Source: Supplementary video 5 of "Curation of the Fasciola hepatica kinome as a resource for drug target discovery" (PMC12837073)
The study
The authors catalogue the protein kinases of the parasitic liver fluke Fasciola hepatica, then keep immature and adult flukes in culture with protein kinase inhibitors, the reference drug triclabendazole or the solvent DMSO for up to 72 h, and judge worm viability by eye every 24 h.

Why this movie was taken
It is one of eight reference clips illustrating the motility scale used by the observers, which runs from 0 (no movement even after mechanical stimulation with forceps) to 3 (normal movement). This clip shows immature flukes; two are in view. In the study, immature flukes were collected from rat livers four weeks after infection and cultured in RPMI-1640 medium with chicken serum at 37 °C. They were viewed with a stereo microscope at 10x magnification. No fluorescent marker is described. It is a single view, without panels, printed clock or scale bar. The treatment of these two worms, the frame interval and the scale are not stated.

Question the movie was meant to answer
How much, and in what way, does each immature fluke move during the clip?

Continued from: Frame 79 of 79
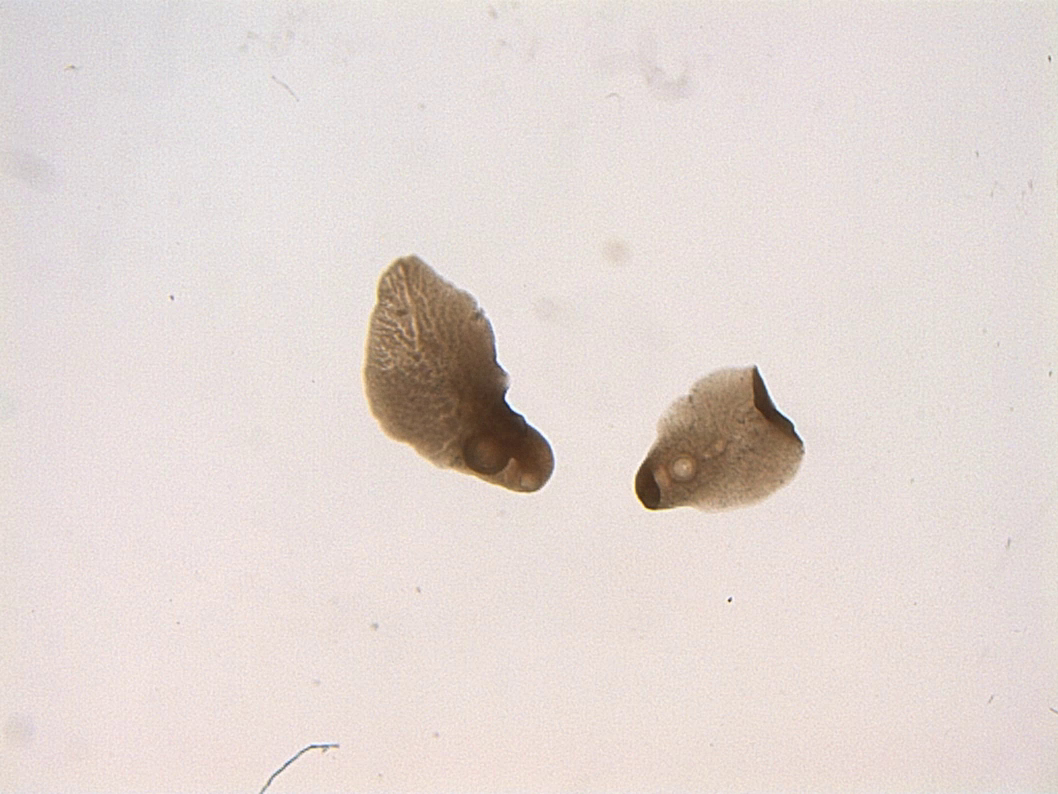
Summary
A fluke is a soft muscular body packed with tissue: circular fibres lengthen it, longitudinal fibres shorten it, and one-sided contraction bends or folds it, under control of the ganglia and nerve cords. Both worms probably work this way throughout, judging by shape, since no fibres are visible. The larger fluke starts bent in a C (frame 1), reaches its head forward (11–26), sweeps it sideways (26–30), hooks it into a knob (35) and reaches again (45). It then gathers its front into a club (52–60), twists and rolls its hindbody into a strip (63–72), and unfolds into a leaf with both suckers in view (72–79). The smaller fluke curls and extends its head (1–47), opens its rear fold (45–51), shortens its forebody (53–60), folds its hind end almost to the ventral sucker (63–66), then unrolls it and caps its head again (72–78). Much apparent narrowing and darkening was folded tissue rather than contraction alone. Neither worm crawls steadily, but the smaller ends in nearly its starting outline about a sixth of its starting length further back.

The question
Both immature flukes move repeatedly without visible prodding. The larger moves with wide amplitude along its whole body: reaching, sweeping, hooking, twisting and rolling (frames 26–35, 45, 60–79); its outline changes by about 12% of its area per frame step (median). The smaller moves less, about 5% per step: mainly its head in the first half (11–45), then a large hindbody fold (63–75). Pauses are short; the apparent stop at frame 67 is a repeated frame. In the companion clips the same measure gives about 8% for an immature fluke scored 3, 1.5% for one scored 2, and 0.2% for those scored 1 or 0. If the frame intervals match, both worms here move more than the score 2 fluke, and the other immature clips illustrate 2, 1 and 0, so this one most likely illustrates score 3, normal motility. Absolute speed and the treatment cannot be given.

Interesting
First, front and rear act separately: the larger worm's head reaches while its hindbody stays quiet (35–45), and its head shortens while its rear spreads (60–63). In other trematodes, musculature and nerve cords differ ahead of and behind the ventral sucker, and the hind region is thought to be only faintly contractile (PMC4571110); here the hindbody folds vigorously. I am confident of the pattern, less of the cause; tracking each region, then cutting the nerve cords or separating the ends, would test it.

Second, the smaller worm has a similar hind fold at the start and end (1, 79) after opening it in between (51–60). Flukes in the companion clips also fold their hind ends, including one scored 3, so injury peculiar to this worm is less likely than a common posture or regional bias in muscle tone. Confidence in the recurrence is high, in the cause low; repeated filming, a muscle relaxant and phalloidin staining would help.

Third, vigorous bending produces little travel. The suckers are probably not gripping: the smaller worm's ventral sucker slides back by nearly a quarter of its starting length (53–73), and the larger's swings about and returns. The small backward shift of the smaller worm follows its shortening and stops while loose specks keep drifting, so flow alone does not explain it. Poor purchase on the dish or altered coordination remain possible, with low confidence; comparing untreated and treated flukes on smooth and textured surfaces, scoring attachment separately, would help.

